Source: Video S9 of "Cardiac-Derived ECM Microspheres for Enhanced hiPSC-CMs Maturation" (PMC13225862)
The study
The authors make porous microspheres from decellularized pig heart extracellular matrix (electrosprayed, glutaraldehyde-crosslinked, about 210-233 µm across when made), seed them with cardiomyocytes derived from human induced pluripotent stem cells (hiPSC-CMs), and follow the cultures for up to 8 months.

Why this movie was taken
It is one of a series of recordings of the microsphere cultures from day 30 to day 240; this one is day 180. It is a single brightfield view with no fluorescent marker shown (the cells carry a GCaMP calcium indicator, but it is not imaged here). No drug or electrical pacing is mentioned. The numbered circles (1 red, 2 green, 3 blue) are drawn-on regions of interest used to measure motion; they are not structures. The methods give 100 frames per second for beating videos, but the playback timing of this file is not stated, and many of its frames are repeats. No clock or scale bar is visible in the frames supplied.

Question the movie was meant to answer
Do the cells and microspheres move at this culture age, and if so, how regular is the motion and how does it compare between the marked regions?

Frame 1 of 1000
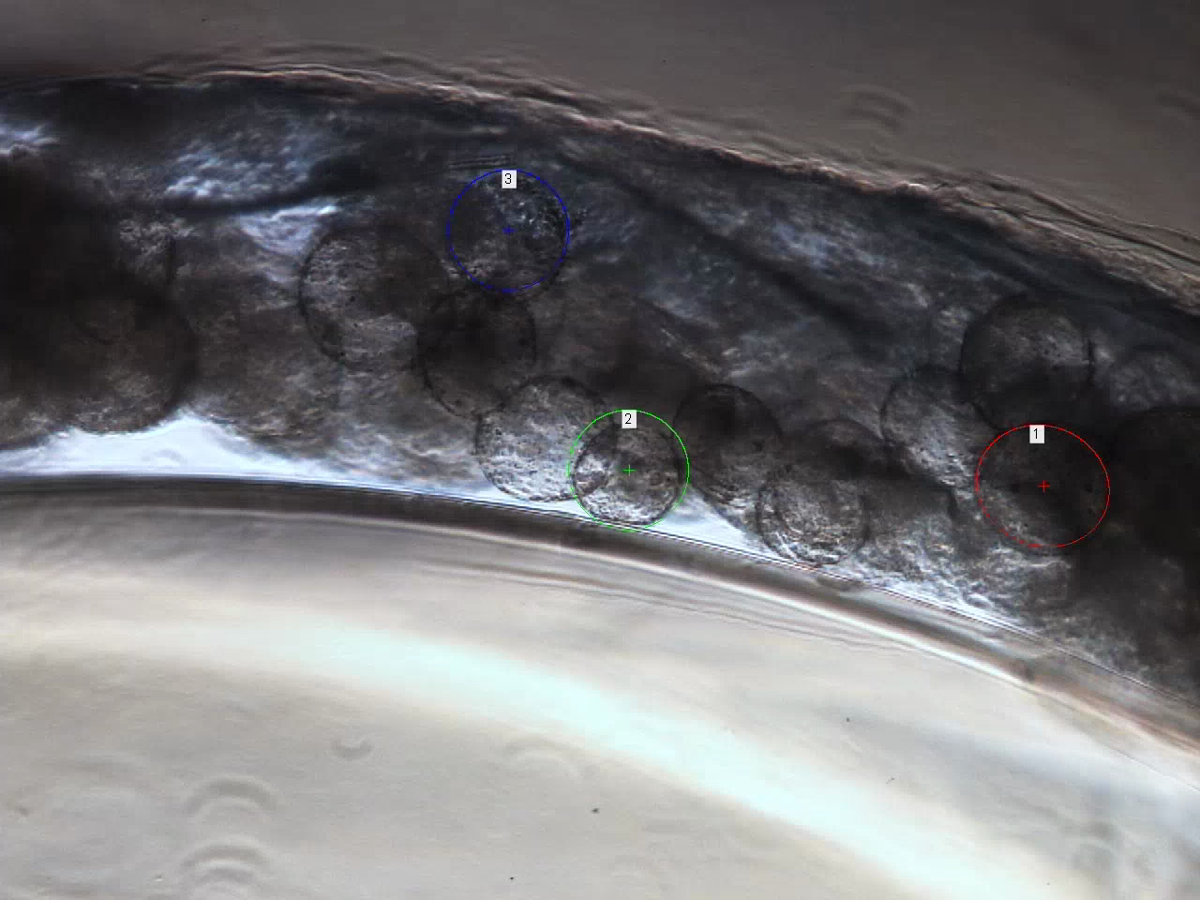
By day 180, the hiPSC-derived cardiomyocytes and their heart-matrix microspheres appear to have merged into one continuous tissue: rounded spheres sit packed and overlapping in a curved band, with dense, streaky material filling the spaces between them and forming a fibrous outer margin. That filling is probably cardiomyocytes plus matrix, perhaps with some non-muscle cells, but unlabelled brightfield shows only thickness and light scattering and cannot identify them. The band follows a smooth curved edge, probably part of the culture vessel, with clear gaps where tissue does not reach it.

In hiPSC-CMs generally, spontaneous depolarisation opens L-type calcium channels, the entering calcium triggers release from the sarcoplasmic reticulum, and sarcomeres shorten until calcium is pumped away. Gap junctions can pass the excitation between cells. The crosslinked microspheres have no motor of their own; attached cells would pull them, and elastic matrix would help return them.

With no pacing mentioned, the recording asks whether such intrinsic beating persists and whether it is shared. Regions 1 and 2 each mark a sphere, far apart along the band, while region 3 lies near the outer margin. The spheres still look round and intact, but one frame cannot tell whether the muscle is contracted, relaxed or quiescent.

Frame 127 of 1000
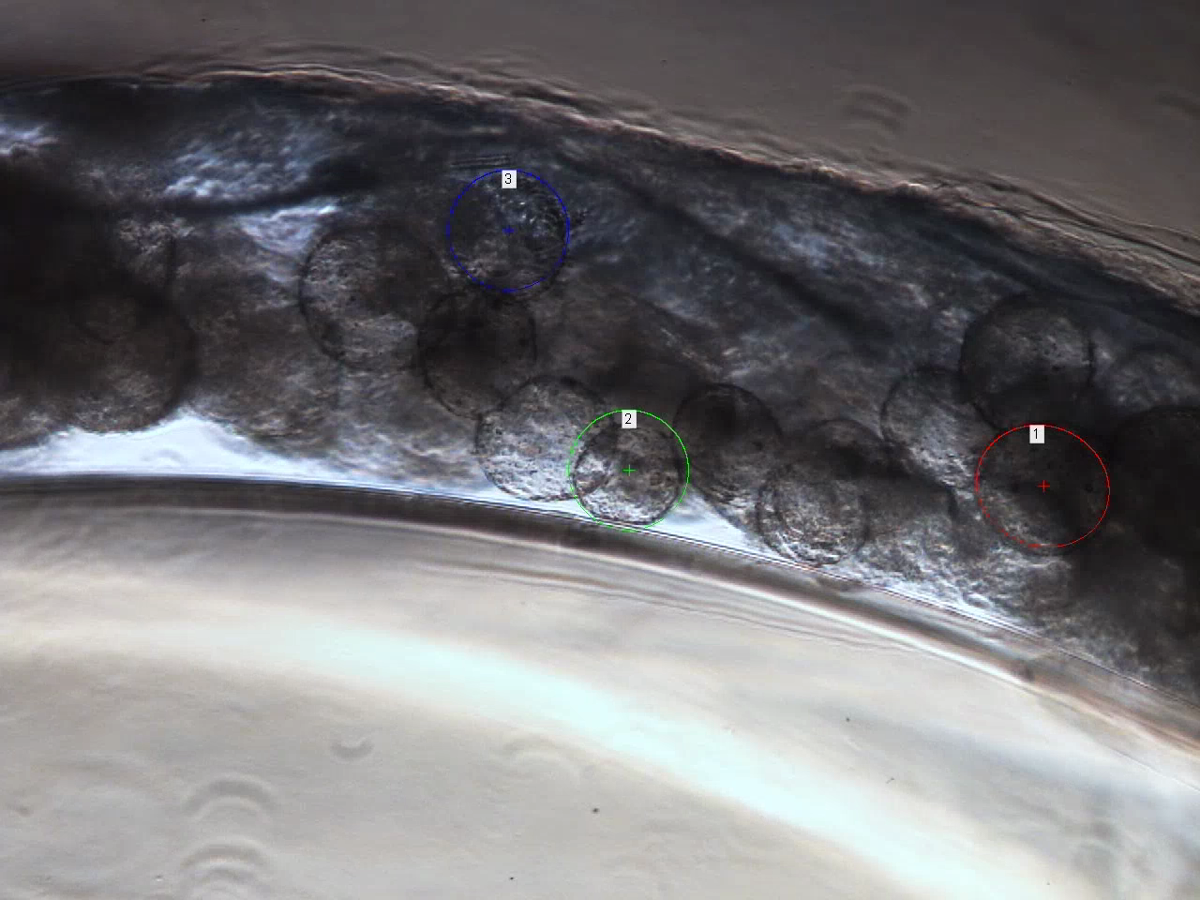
The tissue rests over this interval. No twitch interrupts it, and the spheres at regions 1 and 2, the tissue at region 3 and the fibrous margin keep their positions. The only motion is a very slow drift: the large dark sphere at the end of the band farthest from region 1, the sphere beside region 3 and the tissue in region 3 ease away from the smooth edge by less than half a percent of a sphere's width, and the drift fades by the end. The smooth edge itself stays fixed.

This fits cardiomyocytes resting with calcium low and cross-bridges mostly detached. The fading drift could be the tail of relaxation from a contraction before the recording began, as matrix and crosslinked spheres give up stored strain, or slow settling unrelated to muscle. It also fits tissue that is not beating here at all, or muscle too weak to move the spheres. The stillness gives no rhythm to compare between regions yet, but it shows no lasting contracture.

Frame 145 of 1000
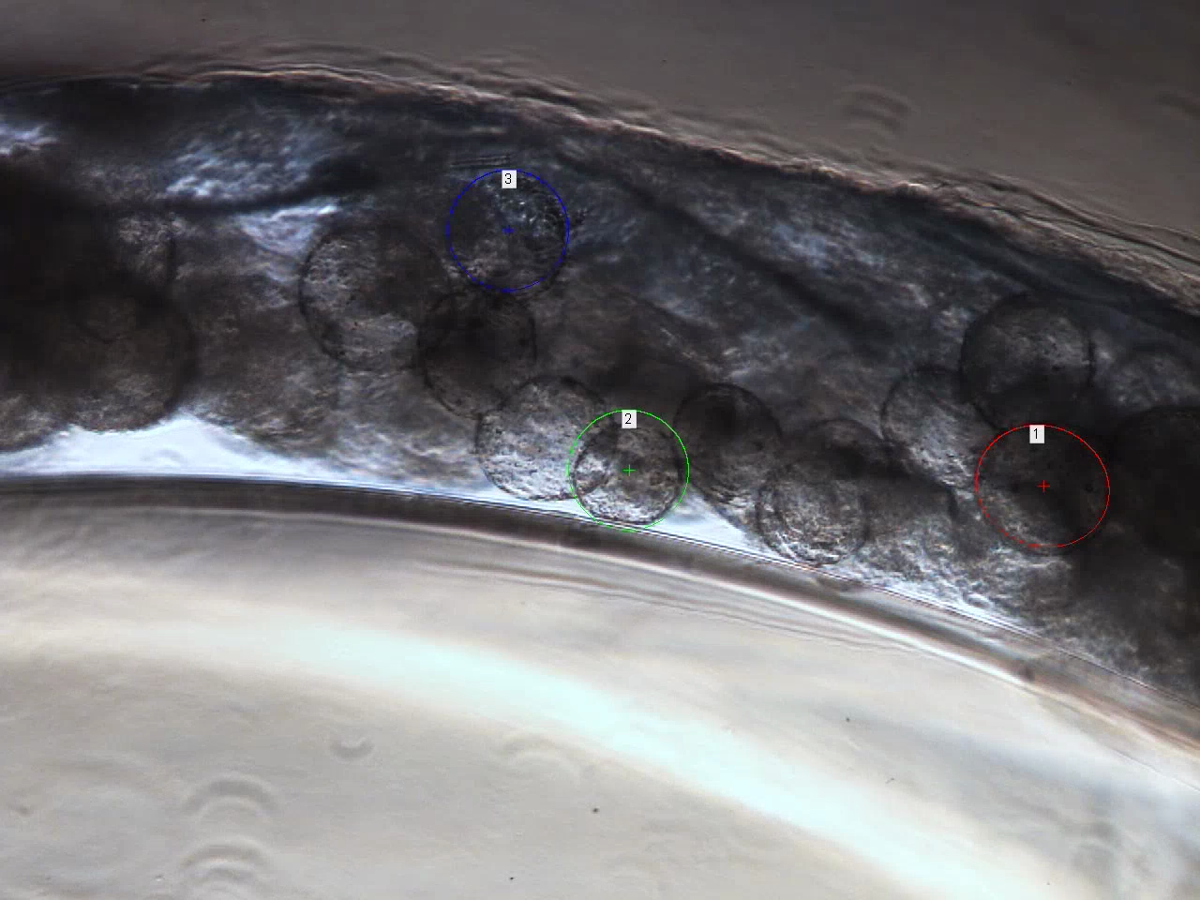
The tissue still rests, except for a very small movement at the end of the band farthest from region 1. There the large dark sphere lifts away from the smooth edge by under one percent of its width and its granular neighbour shifts slightly with it. The spheres in regions 1 and 2, the tissue at region 3, the outer margin and the smooth edge hold their positions.

The lift is far too small to call a beat. It could be the first weak shortening of muscle deeper in the tissue or beyond the view, pulling the far end before anything else moves, or a slight adjustment of the preparation. If it is the former, calcium would be rising there while most cross-bridges remain detached.

The picture itself changes only about every 12 file frames, so this stretch holds very few separate images and its real duration is unknown. In slow-beating single hiPSC-CMs, shortening and relaxation each take roughly 0.2-0.6 s (PMC3984432). The regions still offer no rhythm to compare.

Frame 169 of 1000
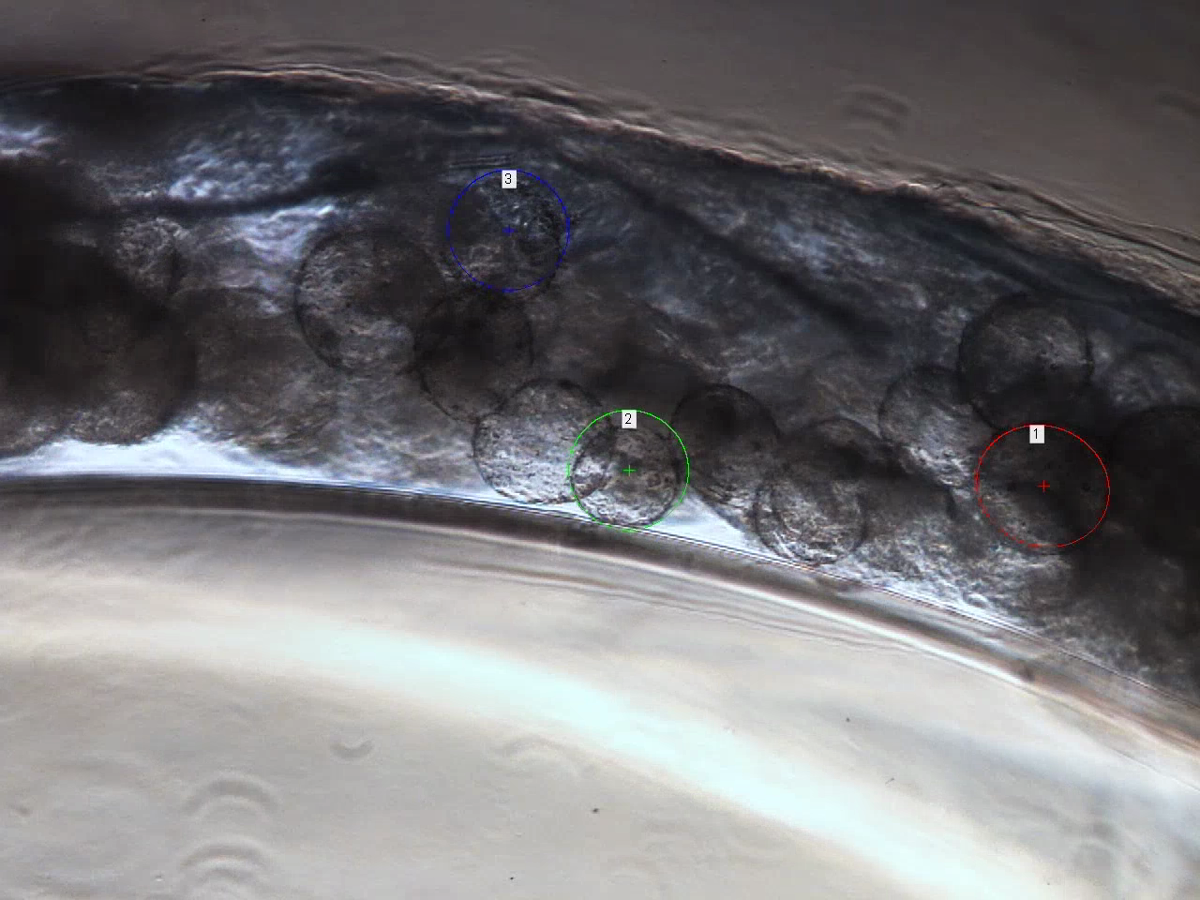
The tissue now makes its first clear movement, most likely the shortening phase of a beat. At the end of the band farthest from region 1, the large dark sphere is drawn toward the smooth edge by about 7% of its width, narrowing the clear gap. The granular tissue beside it is also drawn toward that edge, while the sphere beside region 3 shifts away from region 1. The far end moves first; the sphere beside region 3 and the texture in region 3 follow with the next, larger step, about 12 file frames later. The displacement then holds to the end, although that hold is a single repeated image. The smooth edge stays fixed, so this isn't stage drift.

Probably cytosolic calcium has risen and attached cross-bridges are pulling the spheres through the connecting tissue. Region 3 moves by about 5% of a sphere's width, region 2's sphere by about 2%, and region 1 by hardly more than 1%. That gradient could reflect local activation, or muscle at one end dragging passive tissue. The possibility of an entirely inactive tissue now looks unlikely, but without a return or repeat, a one-off shift remains possible and rhythm can't be judged.

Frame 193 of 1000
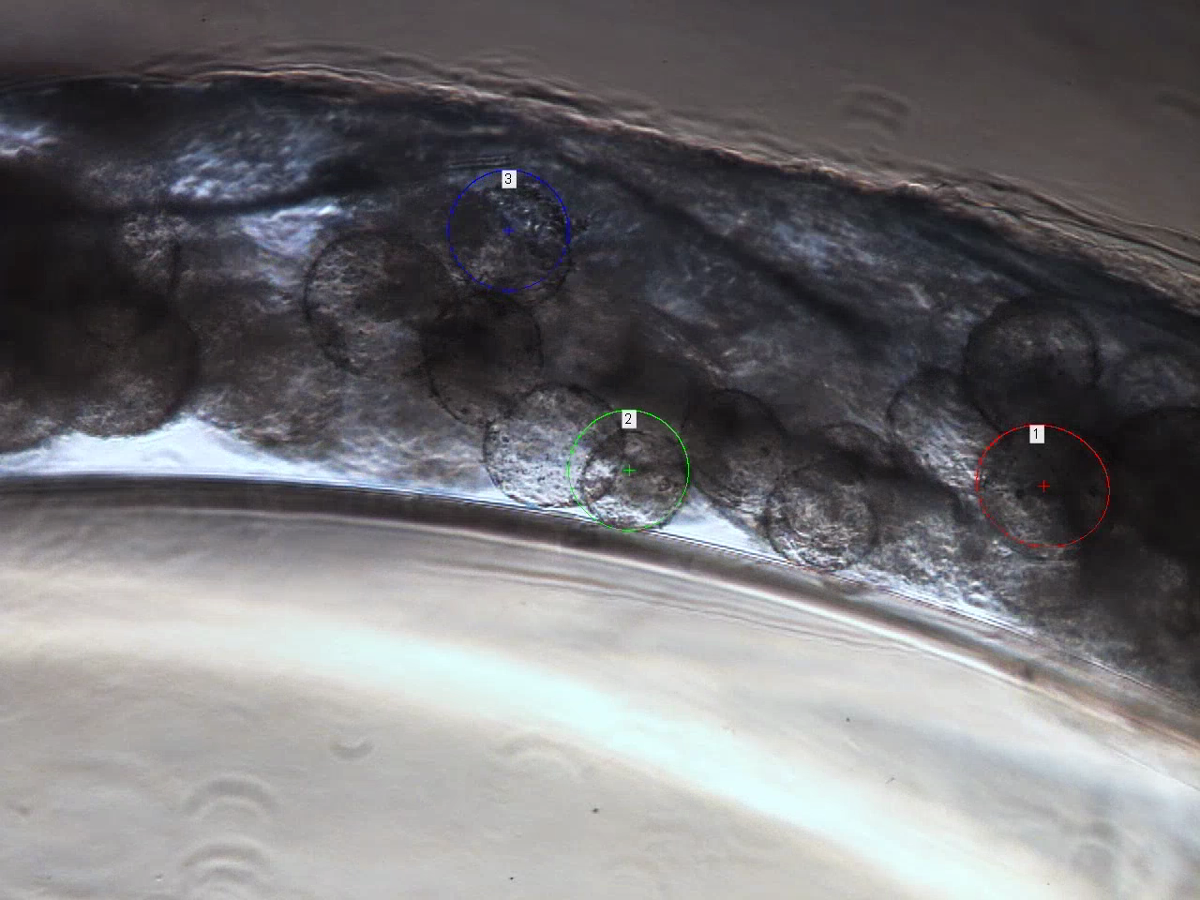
The far-end cardiomyocytes are now most likely relaxing, but the tissue does more than spring back. The large dark sphere stays almost fully drawn down at first, while region 2 and the spheres between it and region 1 have already reversed and moved slightly past rest toward region 1. About two thirds of the way through, the dark sphere lifts and reopens much of its gap, and the whole band jumps toward region 1. The vessel edge stays still.

The second movement overshoots rest by far more than the pull displaced these parts. Region 2 had moved about 2% of its width one way and now lies about 7% the other way, and the dark specks inside region 1 move about 6%, as far as the spheres in the middle. The tissue just beyond region 1 moves the same way. Passive recoil of stretched matrix alone would hardly do this. More probably, muscle at or beyond the region 1 end shortens as calcium is cleared and cross-bridges detach at the far end.

Because the direction reverses, a one-off slump is less likely, although a single cycle still gives no rhythm. Brightfield doesn't show whether excitation itself travelled along the band.

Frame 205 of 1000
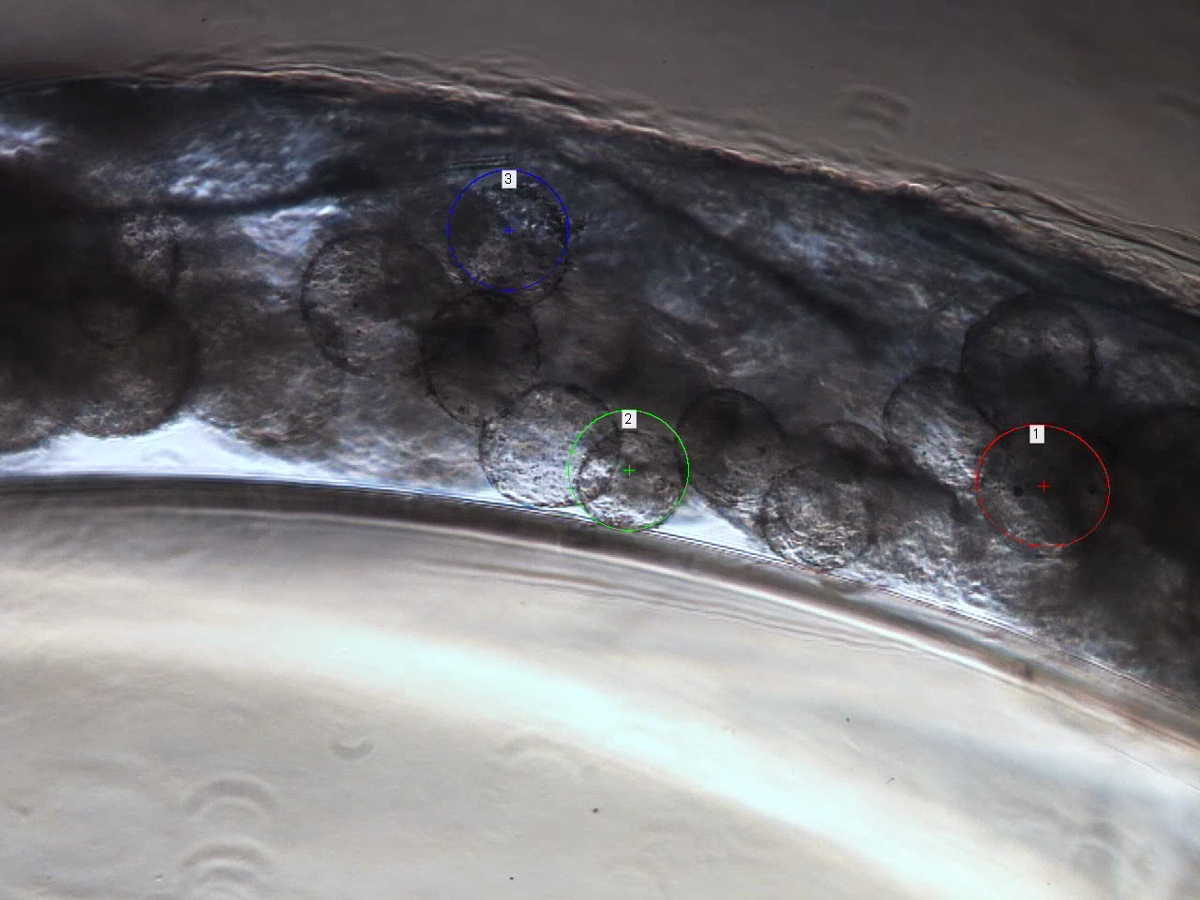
The tissue begins to return from its excursion toward region 1, most likely as the muscle that produced it relaxes. The sphere beside region 3, the spheres around regions 2 and 1, the specks inside region 1 and the tissue just beyond region 1 all shift back away from the near end, undoing roughly half of the displacement along the band. This comes as one early step and then the same image repeats, so the apparent stop is not informative. The large dark sphere at the far end shifts only slightly and its gap stays open, whereas the earlier shortening drew that sphere toward the vessel edge; this is not a second pull there.

If muscle near or beyond region 1 shortened after the far end, its calcium would now be falling and its cross-bridges detaching. A purely elastic rebound settling back remains possible but fits less well, because the excursion was several times larger than the pull that preceded it in the middle of the band. Regions 1 and 2 shift together, which shows mechanical linkage, but there is still no second comparable beat from which to judge rhythm.

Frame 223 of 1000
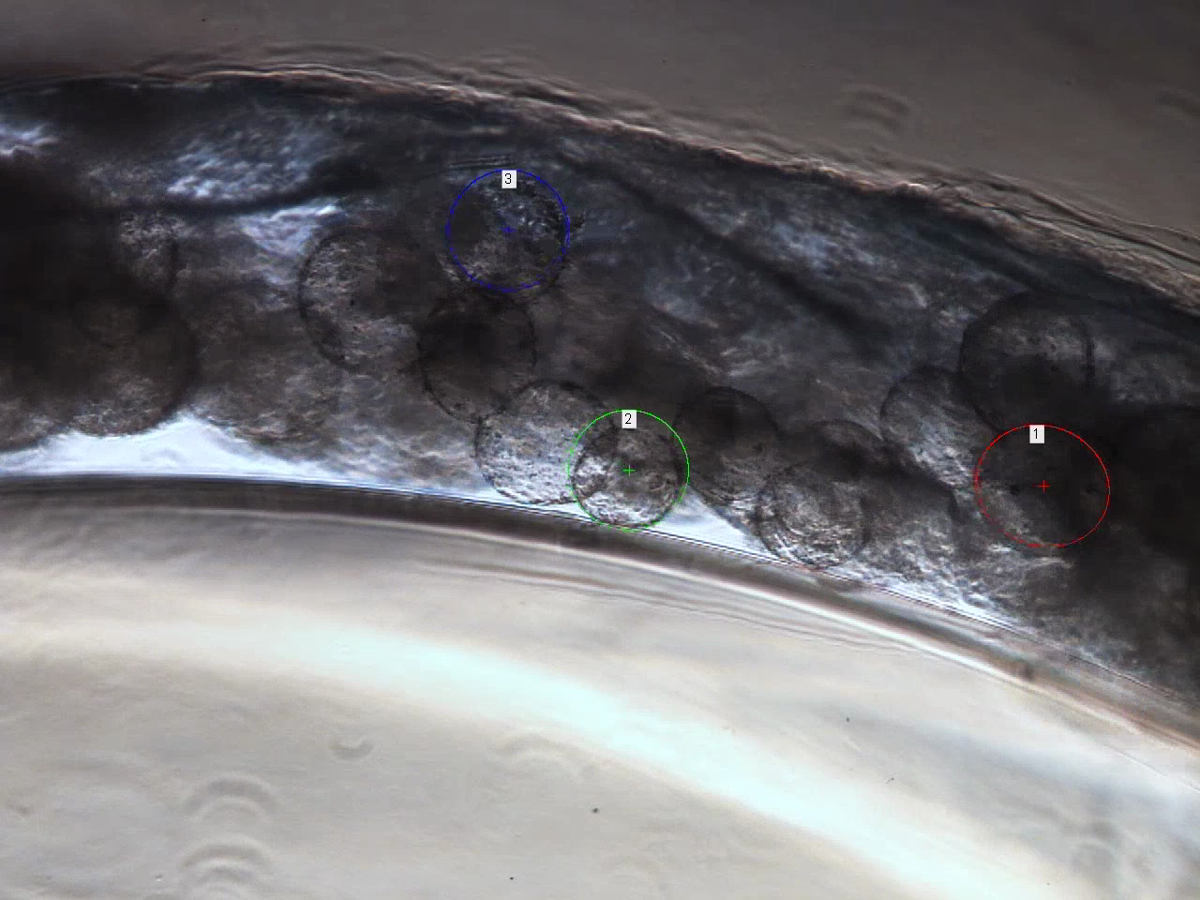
The tissue completes most of its return from the excursion toward region 1, probably finishing the relaxation of the muscle that produced it. The spheres beside regions 2 and 3, the granular sphere between regions 2 and 1 and the specks inside region 1 all slide away from the near end by about 3% of a sphere's width, which brings them nearly back to their resting place along the band. The large dark sphere lifts a little further off the vessel edge and its gap widens slightly. The vessel edge and outer margin stay put. The shift arrives in one image after a run of repeats, so its true speed cannot be read.

The far sphere moves away from the edge rather than toward it, so no new contraction is starting there. What remains is a displacement of about 2% of a sphere's width toward the vessel edge in the far and middle spheres, which fits viscoelastic matrix and crosslinked spheres still holding some strain as the last cross-bridges detach. Regions 1 and 2 again move together, still without a second beat to time.

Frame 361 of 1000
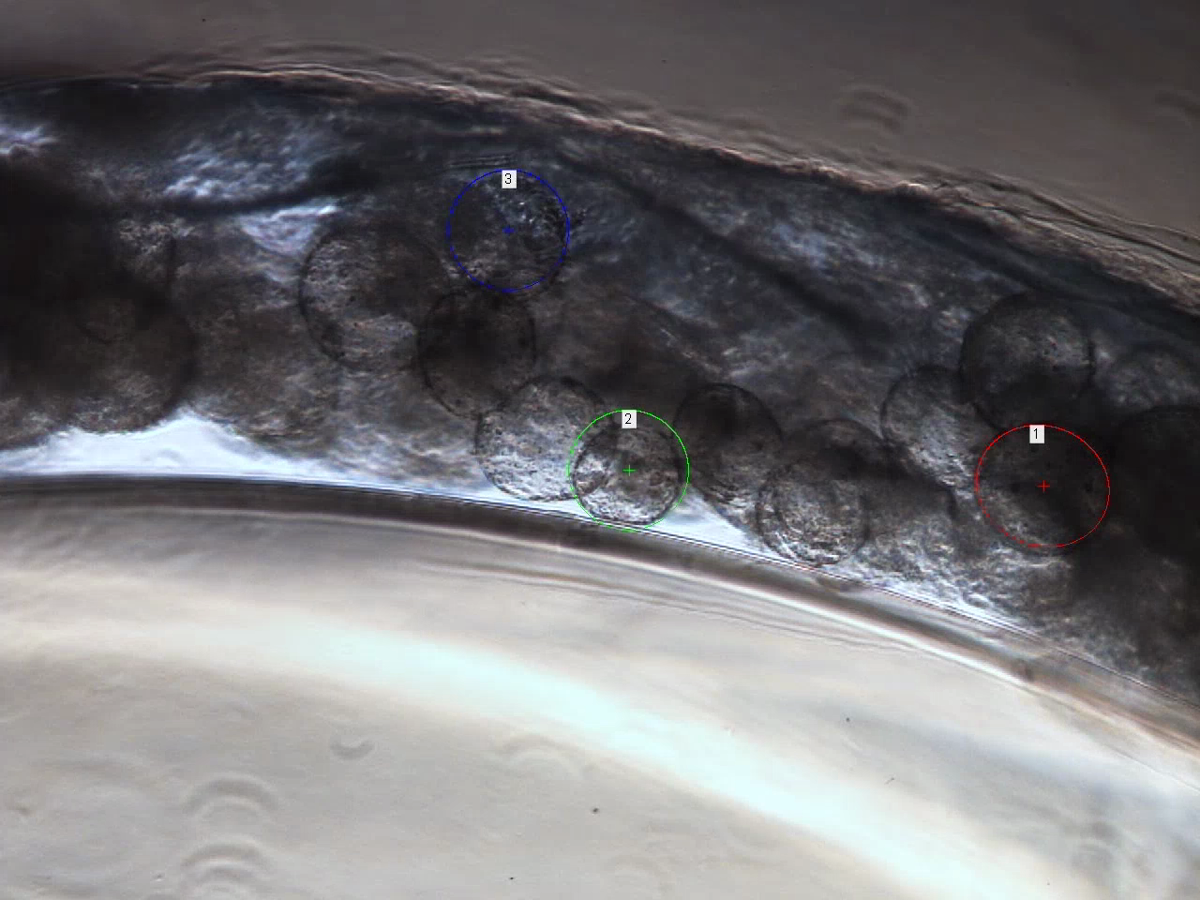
The tissue settles slowly back to rest, and the cardiomyocytes are most likely in a long diastole with no second beat. The displacement left after the first beat fades smoothly: the large dark sphere, the sphere beside region 3, region 3 and the sphere at region 2 ease away from the vessel edge by about 2% of a sphere's width, losing half of what remains roughly every 25-30 file frames, until they lie almost exactly at their resting positions. Region 1's specks have little left to recover. The vessel edge stays fixed.

This gradual return is unlike the abrupt steps of the beat, and fits viscoelastic matrix and crosslinked spheres releasing strain, perhaps with a slow decline in residual muscle tension. Meanwhile calcium is probably low, the sarcoplasmic reticulum is refilled, and the pacemaking cells have not yet reached threshold. No pull or recoil breaks the decay, so a missed beat of similar size is unlikely. If beating is regular, its period exceeds roughly 210 file frames from the first pull. One beat cannot establish regularity.

